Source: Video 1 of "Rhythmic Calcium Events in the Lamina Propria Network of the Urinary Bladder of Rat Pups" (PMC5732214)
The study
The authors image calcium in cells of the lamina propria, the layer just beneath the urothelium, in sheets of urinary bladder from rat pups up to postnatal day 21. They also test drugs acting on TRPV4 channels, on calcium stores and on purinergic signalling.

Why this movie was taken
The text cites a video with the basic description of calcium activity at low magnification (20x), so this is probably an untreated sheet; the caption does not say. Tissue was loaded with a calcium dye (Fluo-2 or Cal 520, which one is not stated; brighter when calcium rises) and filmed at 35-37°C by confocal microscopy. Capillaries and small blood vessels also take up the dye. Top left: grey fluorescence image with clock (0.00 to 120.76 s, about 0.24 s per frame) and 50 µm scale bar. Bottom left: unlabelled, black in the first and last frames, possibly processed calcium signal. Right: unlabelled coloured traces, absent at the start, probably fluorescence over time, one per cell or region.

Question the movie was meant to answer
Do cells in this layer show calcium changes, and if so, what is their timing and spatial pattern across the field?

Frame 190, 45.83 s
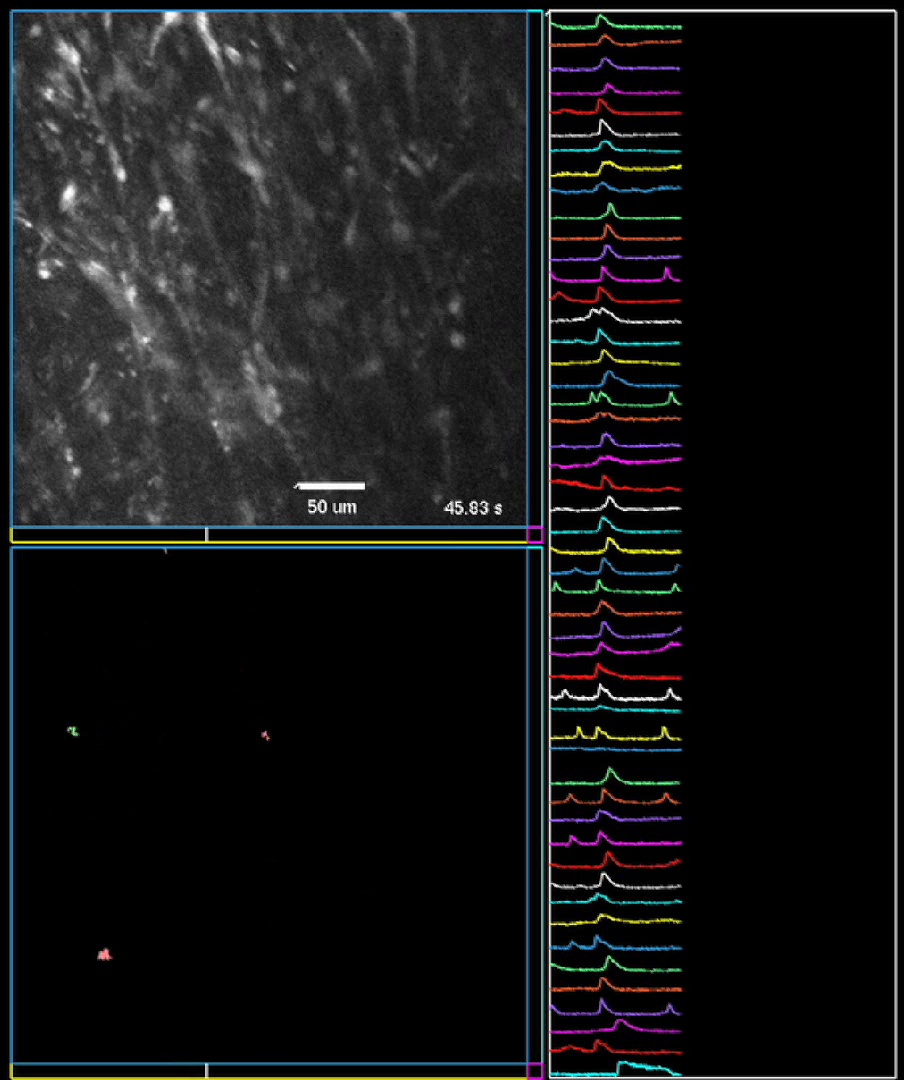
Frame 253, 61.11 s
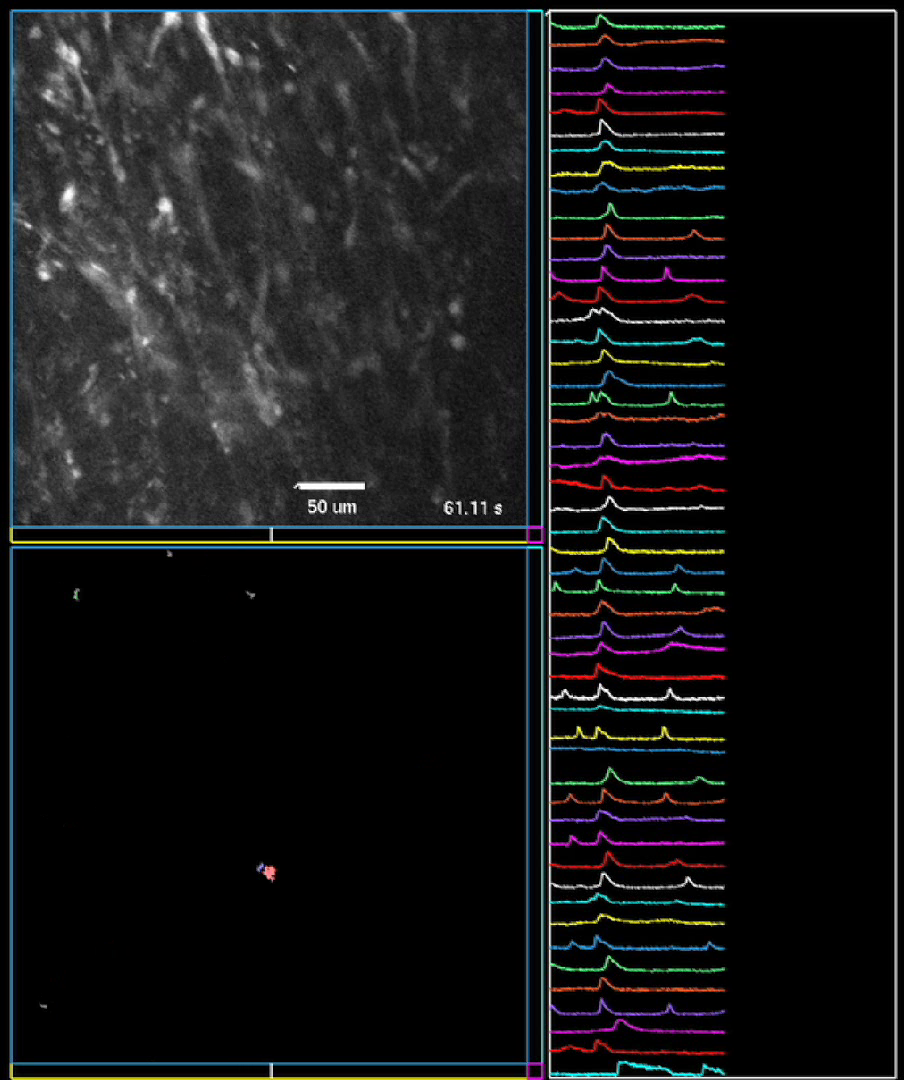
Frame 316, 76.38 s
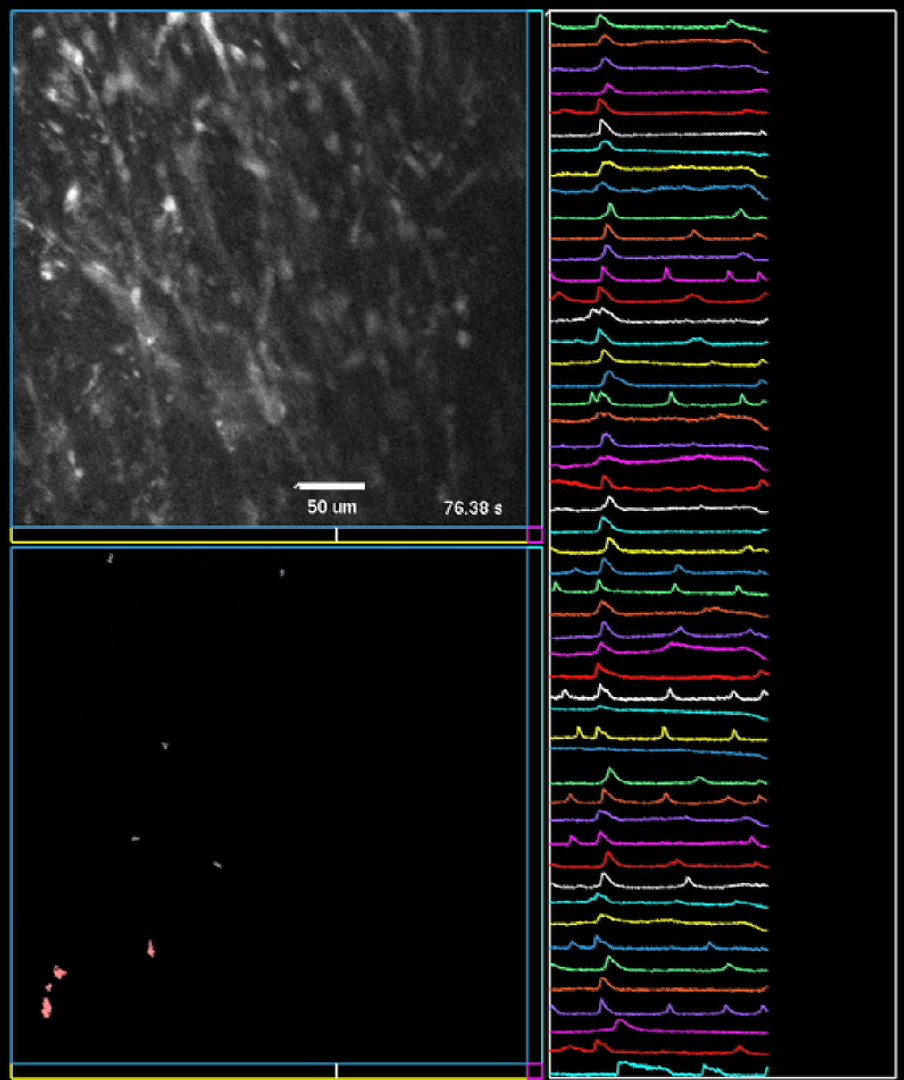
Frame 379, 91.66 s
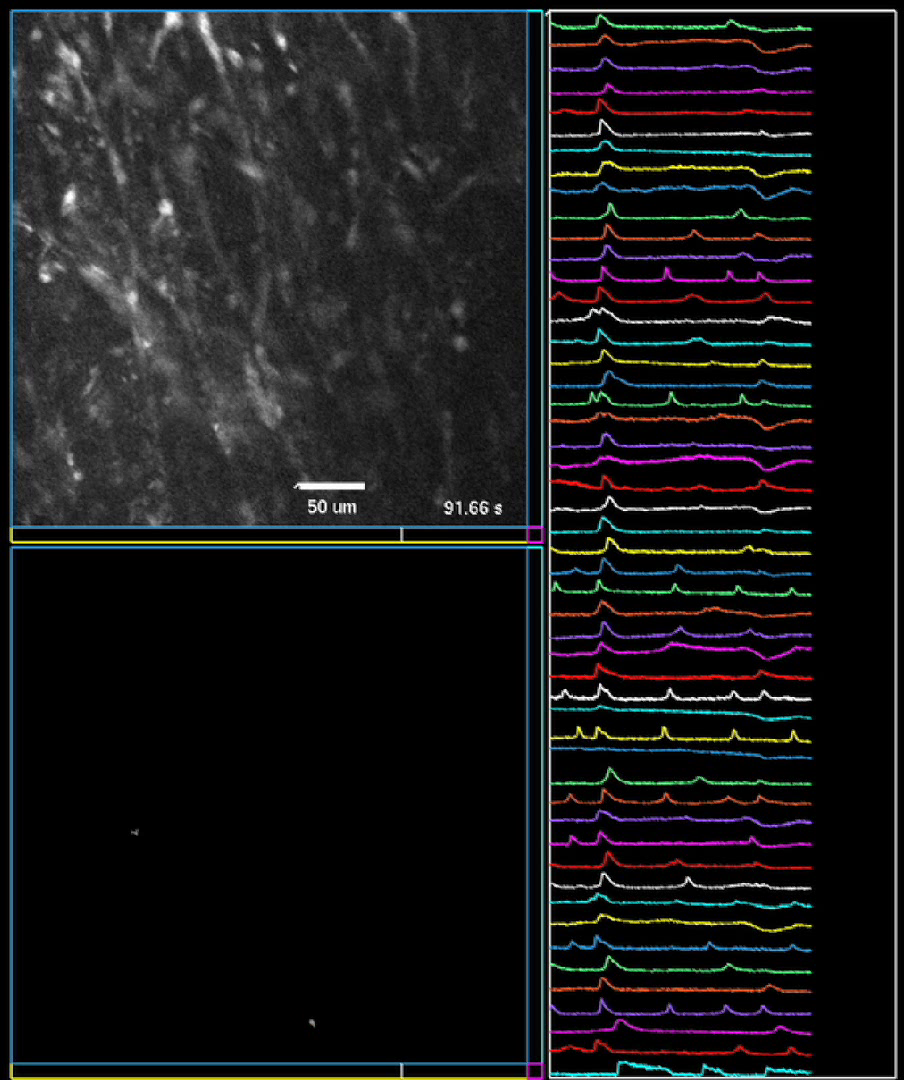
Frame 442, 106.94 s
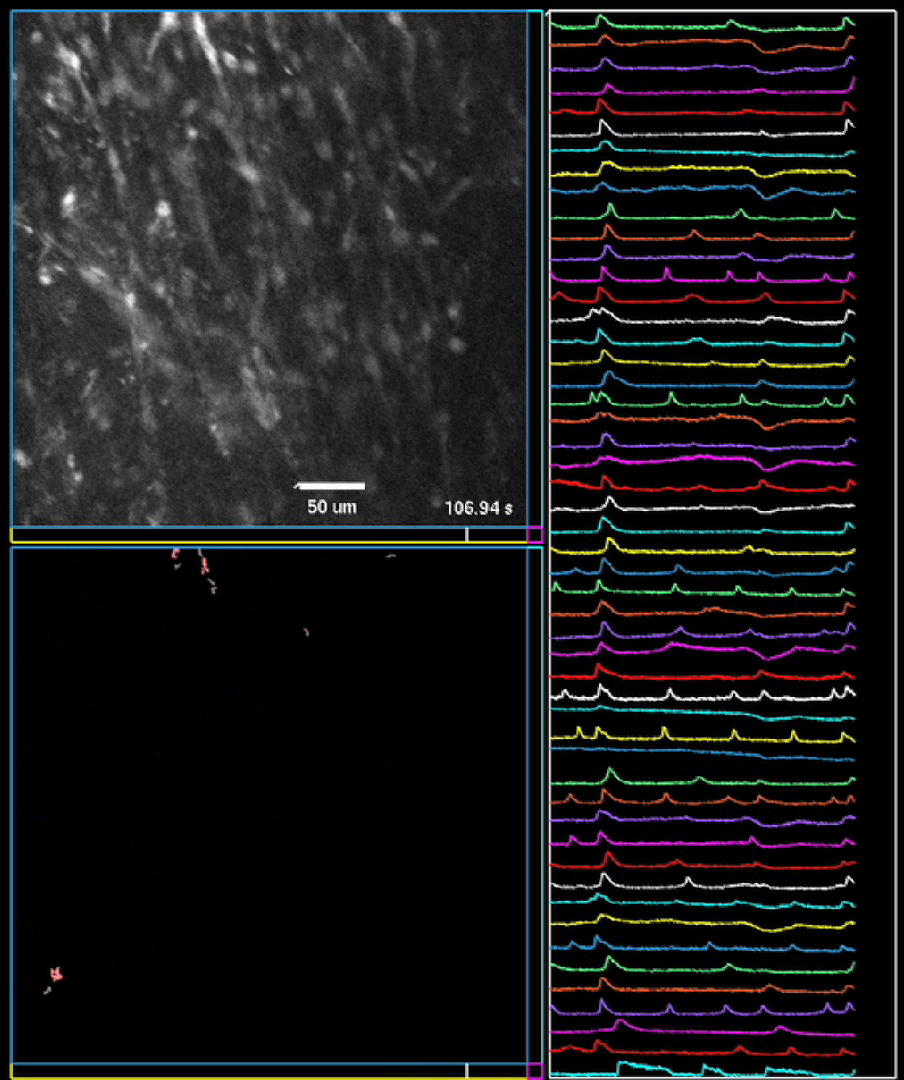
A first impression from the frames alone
Tissue pull comes before most of the visible calcium rise in the reversed wave. In the frames the tissue begins sliding 3-4 µm toward the wave's entry side at about 68-69 s, while clear calcium rises cross the field only from about 70 s. In the first and third waves the slide starts just after calcium rises at the entry edge. Known: suburothelial cells can respond to stretch, and TRPV4 is a candidate route. Inference: contraction outside the view may stretch cells ahead of the front, so the spread could be partly mechanical as well as purinergic or through gap junctions. The simpler reading is that a contraction just outside the view, driven by the same wave, drags the tissue passively.

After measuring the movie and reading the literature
Tissue tug outruns calcium wave, probably passive drag
When a calcium wave enters this sheet of young rat bladder lining from the opposite side, the tissue is tugged toward that side before most cells light up, but the larger tug brought neither a faster wave nor more responding cells, so it is probably drag from a contraction just outside the view, although no test in this movie can prove the cause.

The tests that would settle the cause (blocking contraction, imposing a pull, seeing the tissue beyond the right edge) cannot be run on this movie. What follows separates what is seen from what is inferred.

Seen: three calcium waves cross this sheet of bladder lamina propria, left to right near 16 and 102 s and right to left near 69-75 s. Each comes with a reversible slide toward its entry side (3 of 3). The reader's observation largely holds. In the reversed wave the right side starts to move at 68.5 s, and 90% of 93 responding cells brighten only after their own position has moved half a micrometre, by a median 2.6 s. Near the entry edge, 0 of 18 cells fire before the slide reaches a tenth of its peak, against 11 of 32 and 14 of 36 in the other waves.

Two things make this less surprising. The average of the outermost right strip rises within about a second of the slide, and in all three waves the slide gains on calcium with distance from the entry edge, as a pull that spreads quickly must. And the place of shortening differs: 11 and 9 of 12 neighbouring tile pairs shorten in waves 1 and 3, but 2 of 12 in the reversed wave, where 12 of 12 stretch. The contraction is therefore probably beyond the right edge (inference).

Does stretch help the wave? The reversed wave had the largest pull, yet its front was not faster (62 µm/s, against 76 and 75) and fewer cells fired (93, against 170 and 143). At the far left, 5 of 30 cells that fired in both other waves did so, despite about 1% stretch. Against my reading, waves also fade with distance (24 of 51 far cells in wave 3), and in one of three testable strips recruited cells were more stretched than unrecruited ones (p=0.01); in another they were less stretched (p=0.04). With position removed there is no relation (rho 0.05, p=0.60). So a mechanical contribution is not supported, and not excluded by one reversed wave.

The paper reports the reversed wave, its partial recruitment and its speed, and no change in basal activity with a TRPV4 antagonist. None of its seven figures or its supplement plots movement. Bladder mucosa contracting on its own is known, as is mechanosensitivity of cultured suburothelial cells. The second movie is the same recording. A practical point: fixed-region traces from such sheets need motion correction.

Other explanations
1. Stretch helps trigger or recruit cells ahead of the front (first reader). About 12%. For: movement is the first detectable event in wave 2 (0 of 18 entry-side cells fire before it); extension of roughly 1% precedes calcium in most wave-2 cells; recruited cells were stretched more at x 250-375 (p=0.01); cultured suburothelial cells respond to mechanical stress. Against: no faster front, fewer cells recruited, no strain-recruitment relation once position is removed, no constant strain at firing (medians -0.10% to 1.19%). One reversed wave; not excluded.

2. Contraction of another layer or small vessels not driven by this calcium wave. About 8%. For: movement from 67.65 s, before detectable edge calcium. Against: 3 of 3 slides point to their own wave's entry side.

3. Registration, stage or display artefact as the main cause. About 2%. Against: planted tests, non-uniform slides that reverse with the wave. A separate smooth vertical drift of about 9 px in 121 s exists.

4. Cells at the dim right edge are detected late. A contributor, not a full explanation: edge calcium amplitude 1.7 grey levels, against about 4 at the left. About 3% as the sole cause of the apparent order.

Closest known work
NEAREST: PMC5732214 (the source, opened): same waves, reversal, partial recruitment and speed. LEFT AS NEW: measured slides and strain with each wave, slide before most calcium in the reversed wave, and the local absence of shortening in that wave.

PMC3596269 (opened in passages): isolated pig bladder mucosal strips contract rhythmically on their own, more in juveniles. Same: lining without detrusor contracts. Differs: tension only, another species, no timing against calcium.

PMC7432121 (opened in passages): cultured human suburothelial cells respond to pressure, shear and hypotonic swelling and pass signals to neighbours; it also cites stretch-initiated waves in rat whole mounts (Kanai, not opened). Differs: culture, imposed stimulus.

PMC12395394 (opened in passages): theory in which stretch-activated contractility propagates pulses; no bladder data.

PMC13134435 (opened in passages): review; lamina propria contains smooth muscle fascicles. No strain-calcium timing in those passages.

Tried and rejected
First registration script failed on a library argument and was rewritten. The processed overlay was not used for timing because the paper differentiates and smooths it over ±1 s. Fixed thresholds alone (0.5 µm, 20% calcium) exaggerate the reversal because the wave-2 slide is larger and its edge cells dimmer, so edge timing was redone with fractions of each signal's own peak. My first wording, that edge cells light up together with the tug, was narrowed after counting cells: 0 of 5 before the slide's 10% point and 3 of 5 before its 20% point. The claim that stretch is 'neither sufficient nor necessary' was dropped as too strong, because waves also fade with distance and small strains are near the bias. Strips touching the right crop border were trimmed. Some hinge fits were caught by spontaneous flashes (x=175 in wave 1) and were not relied on. A constant firing strain was looked for and not found. Vertical strain shows scattered shortening (2-3 of 12 pairs in every wave) and does not separate the waves.

